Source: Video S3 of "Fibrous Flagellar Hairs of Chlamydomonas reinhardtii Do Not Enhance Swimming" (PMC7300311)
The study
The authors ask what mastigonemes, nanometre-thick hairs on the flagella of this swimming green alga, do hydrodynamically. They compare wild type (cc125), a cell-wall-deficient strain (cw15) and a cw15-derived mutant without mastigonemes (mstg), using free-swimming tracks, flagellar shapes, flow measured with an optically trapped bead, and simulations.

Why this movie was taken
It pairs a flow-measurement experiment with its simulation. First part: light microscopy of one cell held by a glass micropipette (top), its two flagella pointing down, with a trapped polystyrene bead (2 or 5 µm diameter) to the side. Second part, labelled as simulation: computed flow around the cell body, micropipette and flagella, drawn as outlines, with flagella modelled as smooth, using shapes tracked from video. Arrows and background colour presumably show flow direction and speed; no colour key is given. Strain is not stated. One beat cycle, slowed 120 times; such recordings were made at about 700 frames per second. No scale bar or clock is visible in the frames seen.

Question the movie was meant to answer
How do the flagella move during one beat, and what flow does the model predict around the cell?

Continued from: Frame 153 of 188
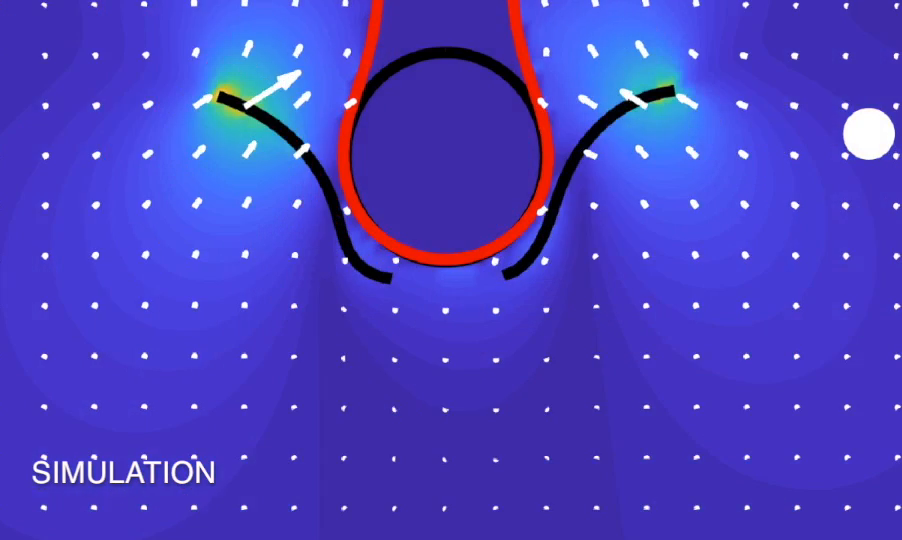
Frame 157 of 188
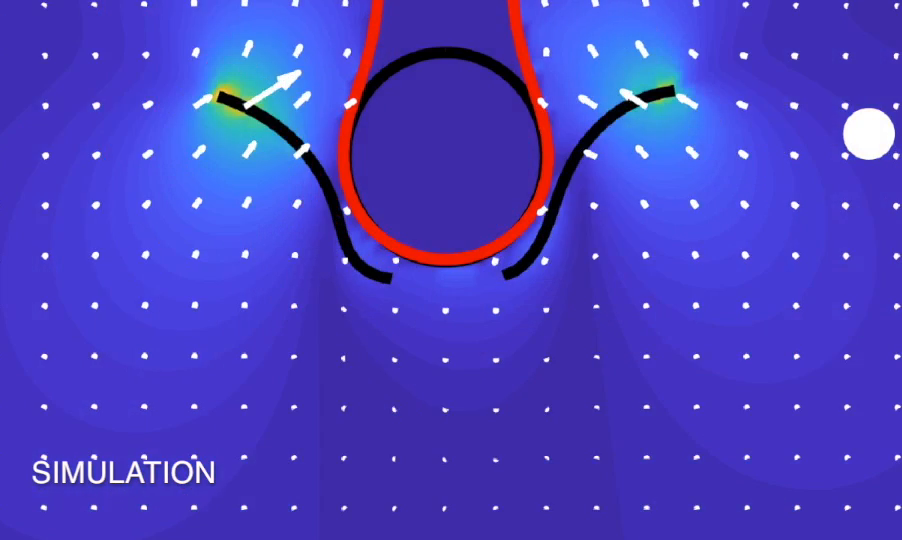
The modelled flagella do not move: both keep the same end-of-power-stroke shape and the predicted flow is unchanged, so this interval holds one tracked instant and adds no new step in the beat.

The held instant does suggest another source for the faint forward flow ahead of the cell. The slow band meets each shaft beside the flank, roughly where the outer part, still sweeping inward, gives way to the bent basal part. That part of the shaft may be almost stationary, with the segments on either side moving in opposite directions. If so, the basal bend is already advancing forward and pushing fluid ahead of it, as an early recovery stroke would, instead of only squeezing fluid from the gap beside the body. The arrows there are too small to separate these explanations; the next tracked shape should help, because a starting recovery would carry the bends forward.

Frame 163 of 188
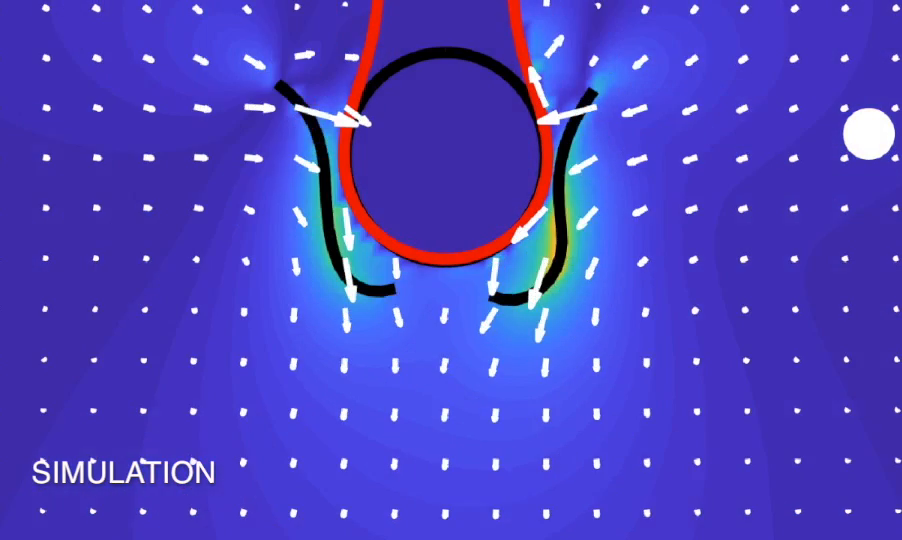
The modelled flagella begin recovery, and the predicted flow reverses ahead of the cell. In one step, probably about 1.4 ms, the basal bends push forward and round out. The fastest fluid shifts from the tips to the proximal shafts, and even fluid on the midline ahead of the cell now moves forward. Forward flow also appears on the outer side of the shafts, so an advancing basal bend explains the faint forward flow noted before better than squeezing alone does.

The distal parts still swing inward by roughly a third of a cell diameter, while the middle shafts align with the flanks and seem to slide forward lengthwise, keeping drag low. Recovery therefore starts at the base before the tips finish closing, probably because dynein activity has already switched proximally.

The bead-side flagellum has the faster proximal flow and the more advanced bend, supporting a slight lead into recovery. Flow near the bead is weak and turns inward and slightly forward.

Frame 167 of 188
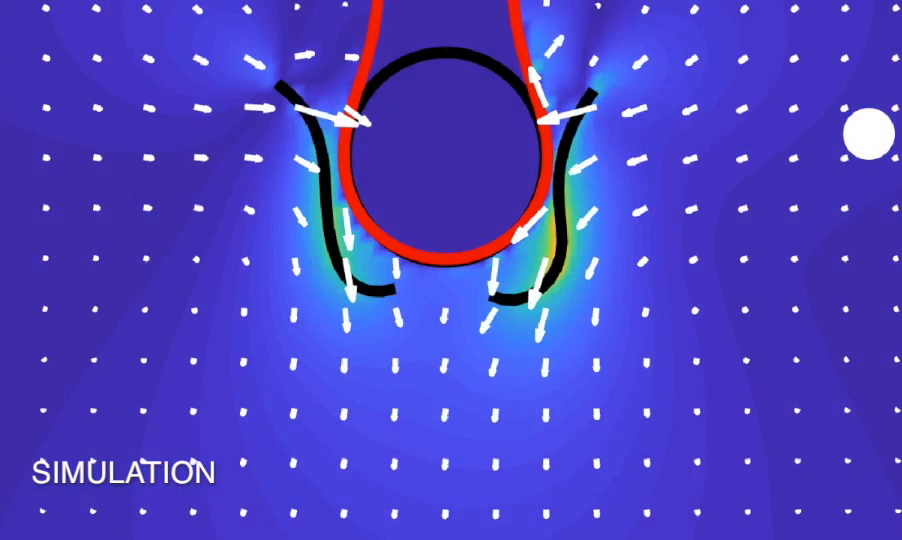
The modelled flagella do not move: both keep the same early-recovery shape and the predicted flow is unchanged, so this interval holds one tracked instant and adds no new step in the beat.

The held instant does show what the mixed stroke does to the fluid. The distal parts, still closing, draw fluid in from the sides, while the advancing basal bends send it forward ahead of the cell, so the inflow turns through roughly a right angle beside the flanks. On the bead side, fluid between the distal shaft and the pipette instead runs rearward and curls outward behind the tip. The closing shaft is probably squeezing fluid out of that narrow gap, so squeezing may still act near the tip even though the basal bend better explains the forward flow. The other flagellum shows no such clear rearward escape, consistent with the two differing slightly in phase or tracked shape.

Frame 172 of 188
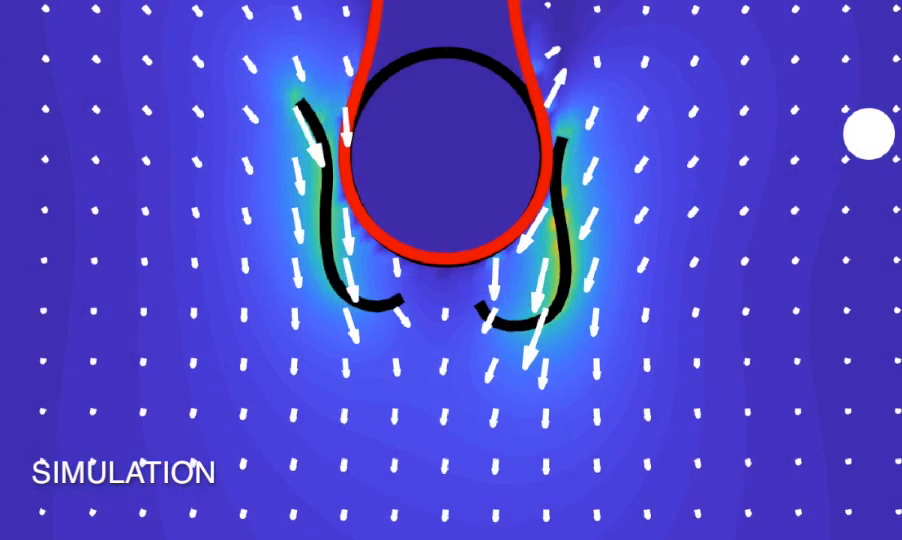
The modelled flagella are now fully in recovery, and nearly the whole length of each moves fluid forward. In one step, probably about 1.4 ms, the basal loops advance and round out further, and the segments next to the bases turn to point more ahead of the cell, as in the living cell. The tips stop mainly closing inward and are drawn forward along the flanks. The inflow from the sides accordingly turns forward, and fast fluid now extends along most of each shaft, supporting the idea of lengthwise, lower-drag sliding.

The bead-side tip moves about 0.3 cell diameter, roughly twice as far as its partner's, and its loop reaches farther forward, which strengthens the case for a slight lead in recovery. Fluid behind that tip still escapes rearward and outward beside the pipette, probably squeezed out as the distal shaft finishes closing on the flank. Near the bead, weak flow is still inward but now leans more forward, opposing the earlier rearward push.

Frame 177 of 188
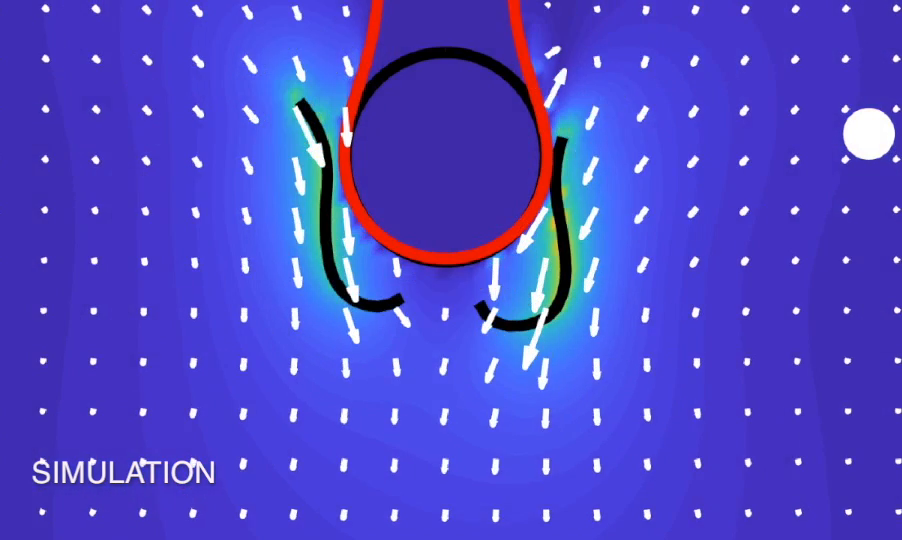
The modelled flagella do not move: both keep the same recovery shape and the predicted flow is unchanged, so this interval holds one tracked instant and adds no new step in the beat.

The held instant does show recovery acting on the fluid as roughly the reverse of the power stroke, but in a different place. Fluid converges on the shafts from beside and behind the cell, then spreads slightly outward as it travels forward, as expected when each flagellum exerts a forward-directed force. With the shafts folded against the flanks, these forces lie close to the cell's axis. On the midline a cell diameter ahead, fluid therefore moves forward nearly as fast as it moved rearward during the broadside power stroke. Beside the cell the two strokes are far from equal: near the bead, flow is now only about an eighth of its broadside value, because the extended shafts had reached out toward that side. A probe beside the cell therefore samples the power stroke much more strongly than recovery.

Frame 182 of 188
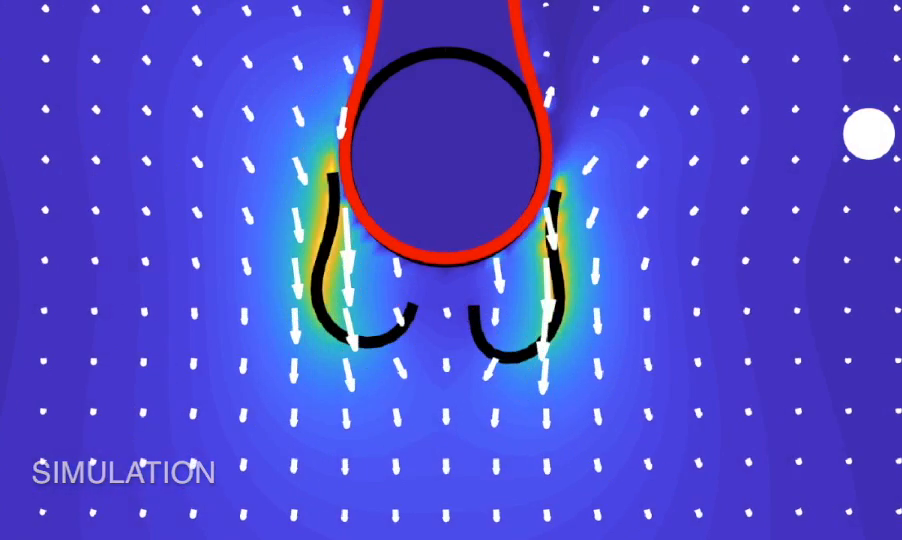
The modelled flagella reach the fast, lengthwise phase of recovery. In one step, probably about 1.4 ms, the loops advance about 0.2 cell diameter while the distal shafts are pulled forward along the flanks. Predicted speed rises, and the fastest fluid now lies beside these shafts with its arrows nearly parallel to them, strengthening the case for lower-drag sliding. The basal segments have turned to point more nearly ahead, and fluid between them is slow, suggesting that the bend and its fastest motion are passing outward.

The flagellum away from the bead now has the faster tip, moving about 0.4 cell diameter against 0.3 for its partner. The bead-side lead therefore shrinks without vanishing, so it looks like a small, variable offset within a synchronous beat. On that side, the rearward escape beside the pipette weakens, as expected once the shaft stops closing on the flank. Flow near the bead stays weak. Both flagella are approaching the U shape in which the simulation began, so the cycle is nearly closed.

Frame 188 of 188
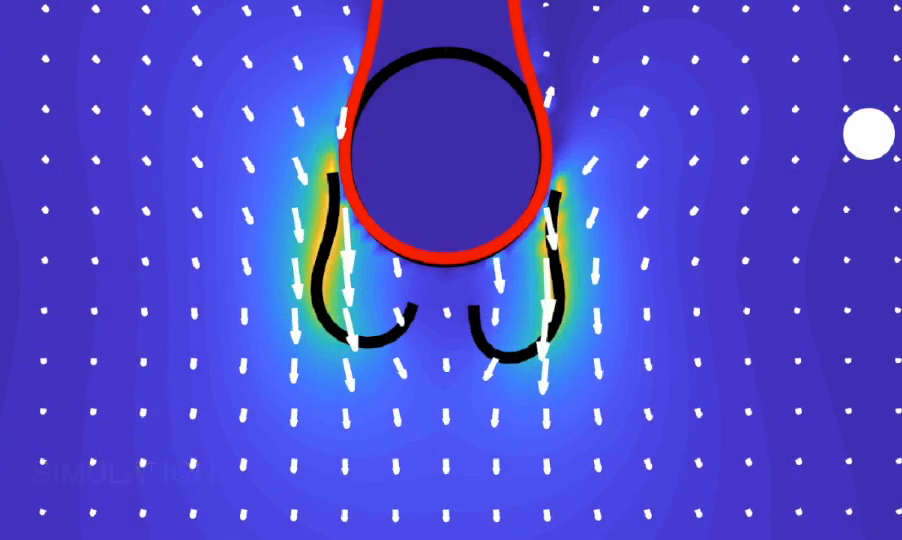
The modelled flagella do not move: both keep the same recovery shape and the predicted flow is unchanged, so the movie ends on one tracked instant, just short of the U shape that would close the cycle.

Taken together, the simulated beat shows how a cell pumps fluid without help from inertia. Broadside power-stroke shafts drove fluid rearward over a wide region. Here the folded shafts slide forward mostly along their length, and although fluid beside them is fast, the flow has nearly vanished at the bead. Summed over the ten snapshots, predicted flow at the bead is strongly rearward, about eight parts rearward to one forward if the colour scale is linear, so the beat leaves net rearward pumping there.

The model produces this asymmetry with smooth flagella, so mastigonemes are not needed for the basic pattern. The living bead moved rearward and outward, then inward, then forward at nearly the same points of the beat, so smooth flagella also give the right direction and timing. Whether mastigonemes add to the flow's strength cannot be judged here; that requires calibrated bead flow, and hair-bearing cells compared with the mutant.

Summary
A held *Chlamydomonas* cell pumps fluid with two nearly synchronous flagella. Known dynein-driven sliding bends each axoneme. Because inertia is negligible, net pumping needs different outward and return strokes. Ten tracked shapes about 1.4 ms apart make up one beat of roughly 14 ms; the frame rate is approximate. In the living cell, U-shaped recovery bends travelled outward (0 ms, frame 1), the shafts swung broadside (about 4 ms, frame 30) and reached the flanks (about 9 ms, frame 59), and recovery loops advanced (about 13 ms, frame 88). The trapped bead followed the beat by about 1% of a cell diameter: rearward and outward (frame 30), inward (frame 59), then forward (frame 69).

The smooth-flagellum model uses closely matching shapes and restarts the clock in recovery, with fluid dragged forward (0 ms, frame 101). Flow reverses by about 3 ms (frame 115), and broadside shafts drive strong, wide rearward flow near 6 ms (frames 134–138). Pumping turns inward and fades by about 9 ms (frame 153). Basal bends restart recovery at about 10 ms (frame 163), and the shafts slide forward along the flanks by about 13 ms (frame 188).

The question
The movie answers clearly how the flagella move: a broadside power stroke led from the base, then a folded recovery whose bend passes outward (frames 1–88). It also shows clearly what the model predicts: rearward flow spread around extended shafts (frames 134–138), reversal beginning ahead of the cell (frame 163), and forward flow concentrated beside folded shafts (frames 101 and 188).

Whether the real flow matches is partly answered. The bead's motion agrees with the model in direction and timing over this one beat, but without trap stiffness or a velocity trace its strength cannot be compared. Strain is unstated, so the mastigonemes' contribution cannot be judged; other work reports conflicting swimming speeds for cells without them [PMC10846610]. The model predicts net rearward flow at the bead.

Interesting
1. Recovery starts at the base while the tips still close (frame 163), and the next power stroke starts while a distal hook persists (frame 115). Dynein activity may switch proximally first. The overlap is clear, the cause a guess. Faster imaging with curvature mapping, in wild type and dynein mutants, could test this.

2. The bead-side flagellum slightly leads recovery (frames 163–172), but not the power stroke (frame 134). In other held cells, the eyespot-side (*cis*) flagellum starts recovery fractionally earlier, and the pair is best synchronised in the power stroke [PMC3973360]. The bead-side one may be *cis*, or tracking error may mislead. Confidence is low. Many beats, with the eyespot located, would tell.

3. The two strokes reach different places. In the model, flow beside the bead is about eight times faster at mid power stroke (frame 134) than in recovery (frame 172), whereas a cell diameter ahead on the midline the two are nearly equal and opposite. A side probe therefore undersamples recovery. I am fairly confident for the model, less for the cell. Moving the bead to several positions, including ahead of the cell, in hair-bearing and *mstg* cells, would test it.

